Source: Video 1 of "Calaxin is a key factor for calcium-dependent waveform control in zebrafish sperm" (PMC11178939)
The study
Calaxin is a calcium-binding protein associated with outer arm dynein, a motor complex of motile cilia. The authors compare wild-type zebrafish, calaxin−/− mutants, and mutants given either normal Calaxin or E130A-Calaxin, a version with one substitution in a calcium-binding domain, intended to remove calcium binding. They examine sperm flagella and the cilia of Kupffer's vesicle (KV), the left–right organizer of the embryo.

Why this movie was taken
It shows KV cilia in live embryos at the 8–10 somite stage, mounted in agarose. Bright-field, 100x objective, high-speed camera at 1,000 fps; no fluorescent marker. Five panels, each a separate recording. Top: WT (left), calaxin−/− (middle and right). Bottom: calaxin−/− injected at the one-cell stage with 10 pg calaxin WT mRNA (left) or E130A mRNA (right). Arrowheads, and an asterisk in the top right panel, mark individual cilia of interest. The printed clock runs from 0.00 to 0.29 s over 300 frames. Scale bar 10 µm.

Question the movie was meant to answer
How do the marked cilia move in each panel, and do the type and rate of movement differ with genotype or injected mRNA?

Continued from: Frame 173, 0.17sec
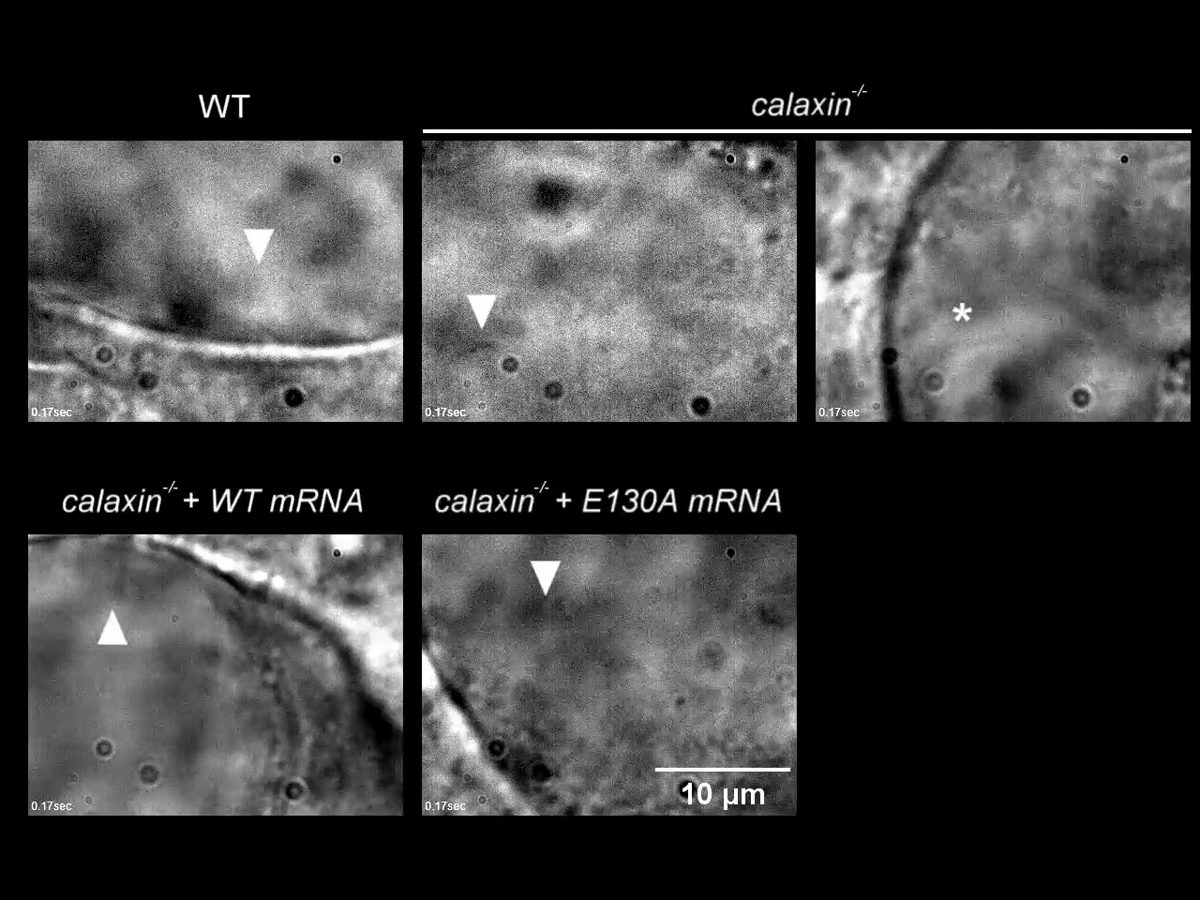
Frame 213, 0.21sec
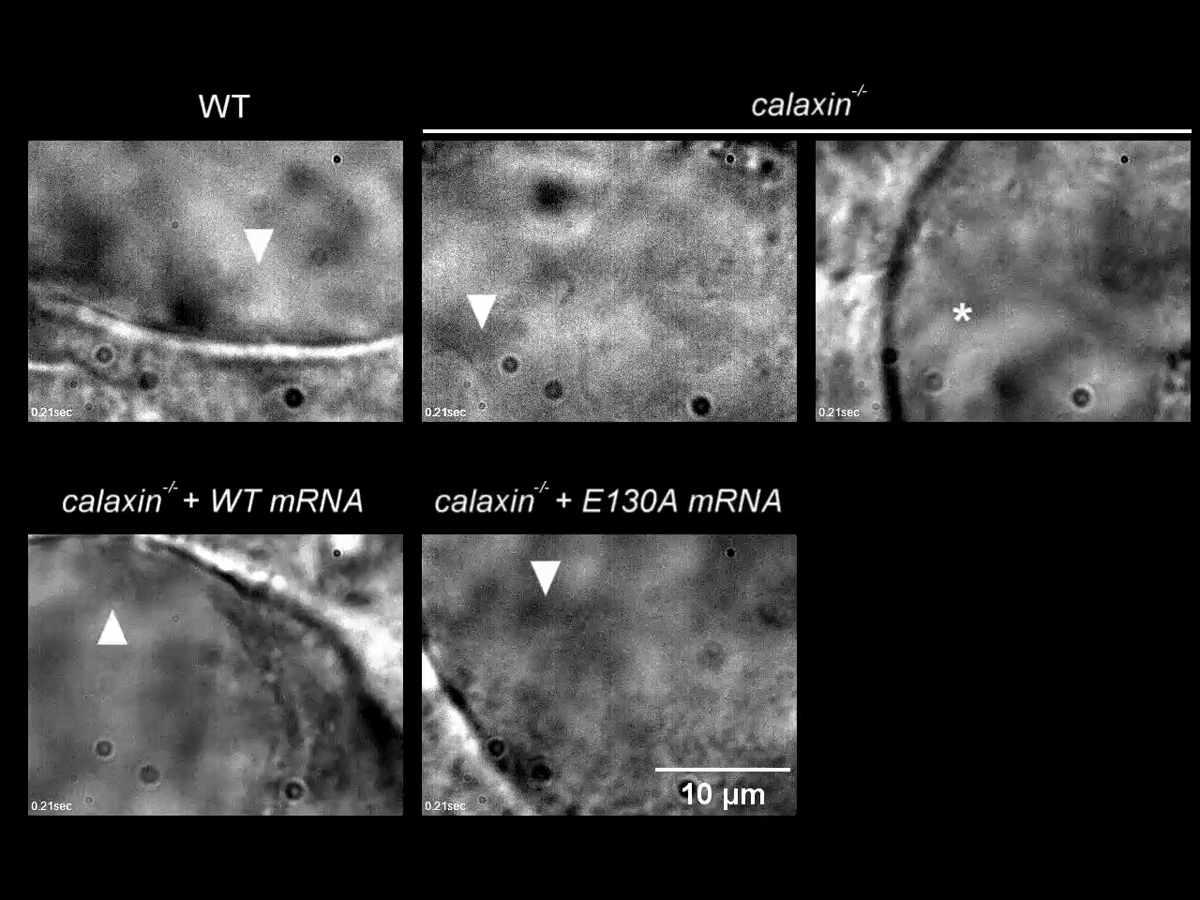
The second cilium in the middle *calaxin*−/− vesicle is still rotating at 0.21 s. Its compact dot draws out into a curve and runs round a loop about 3 µm across, taking 23 to 25 ms per complete turn, or about 40 to 44 turns per second. The marked cilium beside it completes nearly two more turns at a similar rate. The remaining dyneins can thus sustain rotation, though more slowly than in the wild-type cilium at about 53.

The asterisked cilium makes one of its largest strokes: its shaft moves away by 0.18 s, sweeps about 1.7 µm toward the mark by 0.194 s, and is back near its far limit at about 0.21 s. This vigorous swing, soon after a near stall, shows that its motors can still make a large bend. What seems unreliable is when they do so.

The WT-mRNA and E130A cilia continue at about 57 and 61 turns per second without missing a turn. Restored Calaxin of either type is associated with regular beating in these vesicles.

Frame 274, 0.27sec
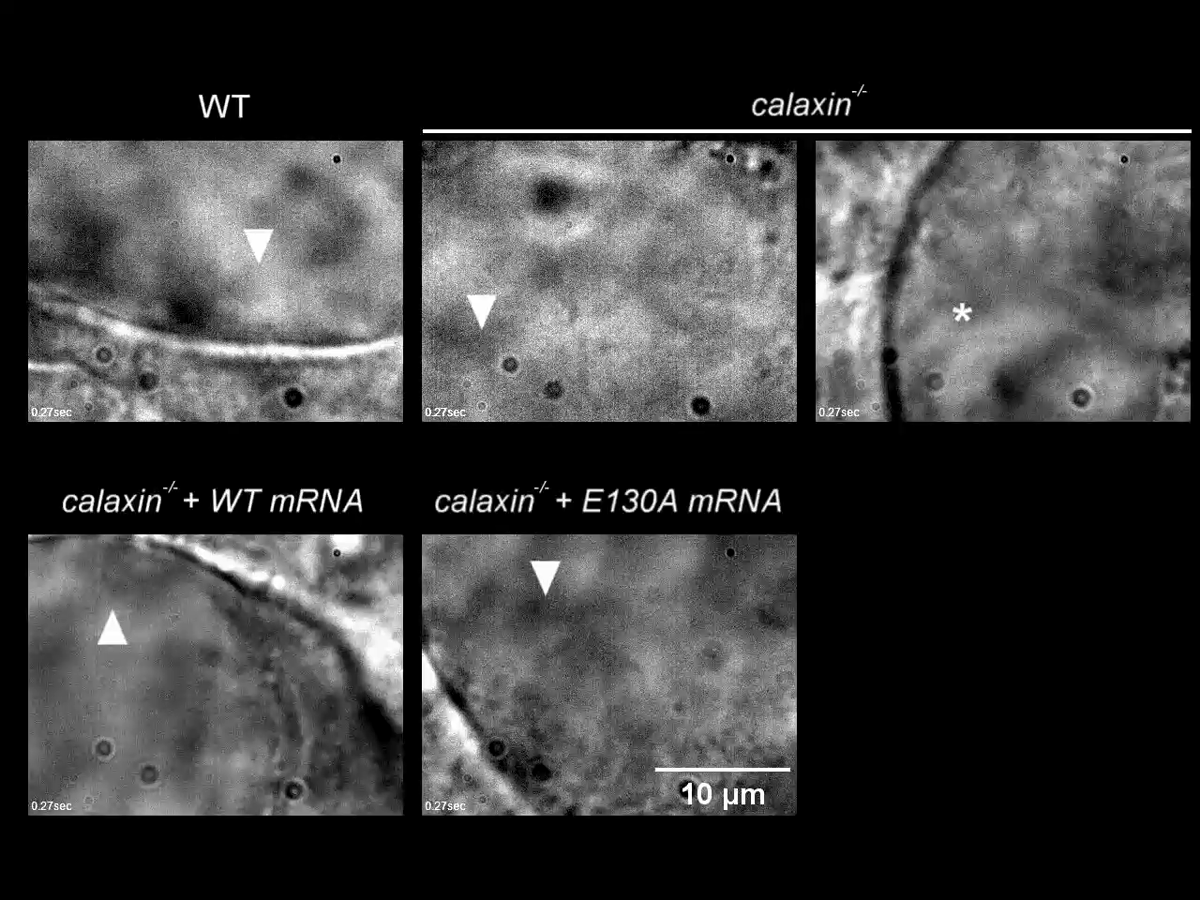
The contrast between orderly and irregular beating persists at 0.27 s. The asterisked cilium makes a small excursion toward its mark, then holds almost still at mid-path from about 0.23 to 0.245 s, moving less than 0.2 µm, before it moves away and back again. Longer strokes before this pause show that the axoneme can bend, so the stall probably reflects a failure to start or propagate the next bend. A shift in the plane of bending could contribute.

The dyneins that remain without Calaxin still drive rotation in the middle mutant vesicle. The marked cilium slants, flattens, tilts and bows at about 42 turns per second. Its neighbour takes 22 to 26 ms per turn, again near 40 per second, with no slowing over a quarter of a second.

The wild-type cilium completes about three more turns at 52 per second. The WT-mRNA and E130A cilia hold about 56 and 62, retracing closely similar paths. The rescue cilia thus match wild-type in regularity as well as rate, although each is a single example.

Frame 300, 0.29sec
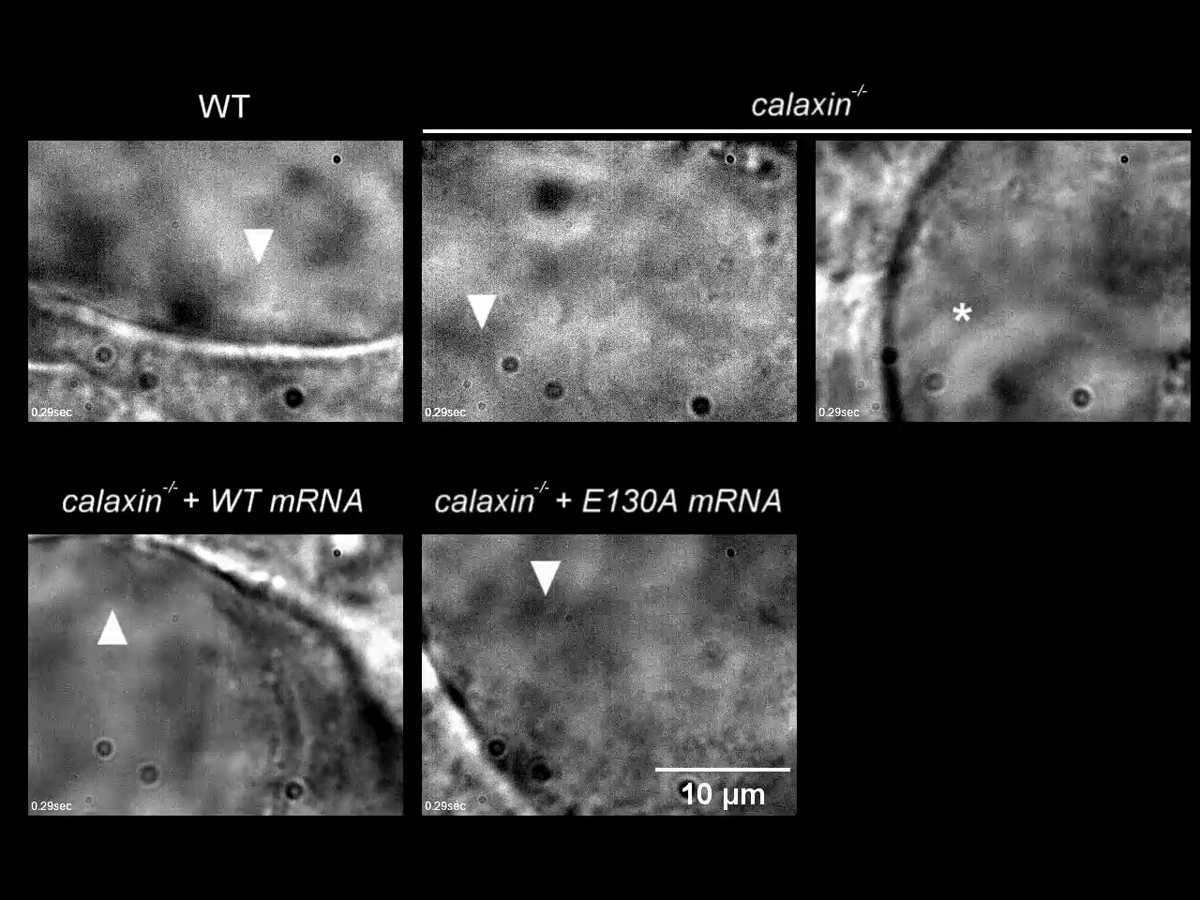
The marked wild-type and rescue cilia are still rotating smoothly as the recording ends. Over the whole 0.3 s the wild-type cilium averages about 53 turns per second, WT mRNA 57 and E130A 61, each turn varying by about 0.6 ms at best resolution. The marked cilium in the middle mutant is slower, about 43, but nearly as steady. Its neighbour keeps a looser loop, with a last turn of about 24 ms and an overall mean near 40 per second.

A third cilium farther across that lumen is also moving, with no single period. The asterisked cilium moves off after its approach near 0.276 s and swings toward the mark once more at the end, completing a record of unequal strokes and pauses. It is irregular, not immotile.

Loss of Calaxin thus leaves some cilia rotating and others poorly timed, perhaps through uneven retention of outer arm dynein. Either injected Calaxin is accompanied by wild-type-like rotation in these single recordings, which suggests that the E130A substitution spares the function needed for a regular KV beat.

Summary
Kupffer's vesicle cells carry motile cilia in which dyneins slide doublet microtubules to drive rotation. From other work, this moves lumen fluid and biases left–right patterning. Every marked cilium moves. The wild-type cilium rotates at about 53 turns per second around a closed loop some 2.6 by 2.9 µm, retracing it closely. Without Calaxin the outcome varies. The marked cilium in the middle mutant repeats cleanly but more slowly, about 43 turns per second, and an unmarked neighbour averages about 40 with a wandering orbit. The asterisked cilium swings 1 to 2 µm toward and away from its mark, with approaches spaced from about 20 to 60 ms, a stay of about 20 ms at one extreme (0.104–0.125 s) and near stalls at 0.16–0.17 and 0.23–0.245 s. It is irregular, not immotile. With WT or E130A mRNA the marked cilia rotate steadily at about 57 and 61 turns per second. Remaining outer arm dynein or inner arm dyneins could power the mutant cilia.

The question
The movie answers this by example. Wild-type, WT-mRNA and E130A cilia show regular rotation at about 53, 57 and 61 turns per second throughout (0.00–0.29 s). The arrowheaded mutant cilium shows regular but slower motion, probably rotation, at 43. The asterisked mutant cilium shows irregular motion with no stable rate. Unmarked cilia agree: two more wild-type cilia turn at about 50 and 61, one more with WT mRNA at 49, and three more with E130A at 60 to 62, whereas two further cilia in the asterisked vesicle have no steady period. Type and rate of movement therefore differ with genotype here, and both mRNAs are associated with restoration. Each condition has only one or two recordings, so the small differences between wild-type and rescue rates should not be read as real. Earlier work likewise found slower or irregular mutant cilia and rescue by normal mRNA (PMC6586612, PMC10139691); immotile KV cilia were found in *armc4* mutants but not *calaxin* mutants (PMC10139691).

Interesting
1. Mutant cilia in one vesicle range from orderly to disordered. One turn later, the marked cilium's shape matches itself about as well as wild-type does (correlation 0.67 and 0.69), its neighbour much less (0.26), and a third hardly at all. In mutant sperm, outer arm dynein is lost mainly from the distal flagellum (PMC10139691), so differing amounts or positions of loss could explain this. I am fairly sure of the variation, unsure why. Imaging beating cilia, then staining the same ones for outer arm dynein, would test it.

2. E130A-Calaxin accompanies full-speed rotation, although in the study's sperm recordings its caption reports weaker calcium-induced asymmetry. Calaxin may support dynein docking without calcium and use calcium only to change waveform. Confidence is moderate. Measuring dynein retention in E130A KV cilia, and beating while calcium is manipulated, would help.

3. The asterisked cilium can make a large stroke soon after nearly stalling (0.16–0.21 s). Its motors may retain force but start bends unreliably, or the bending plane may rotate out of view. Confidence is low. Longer recordings at two focal depths could separate these.

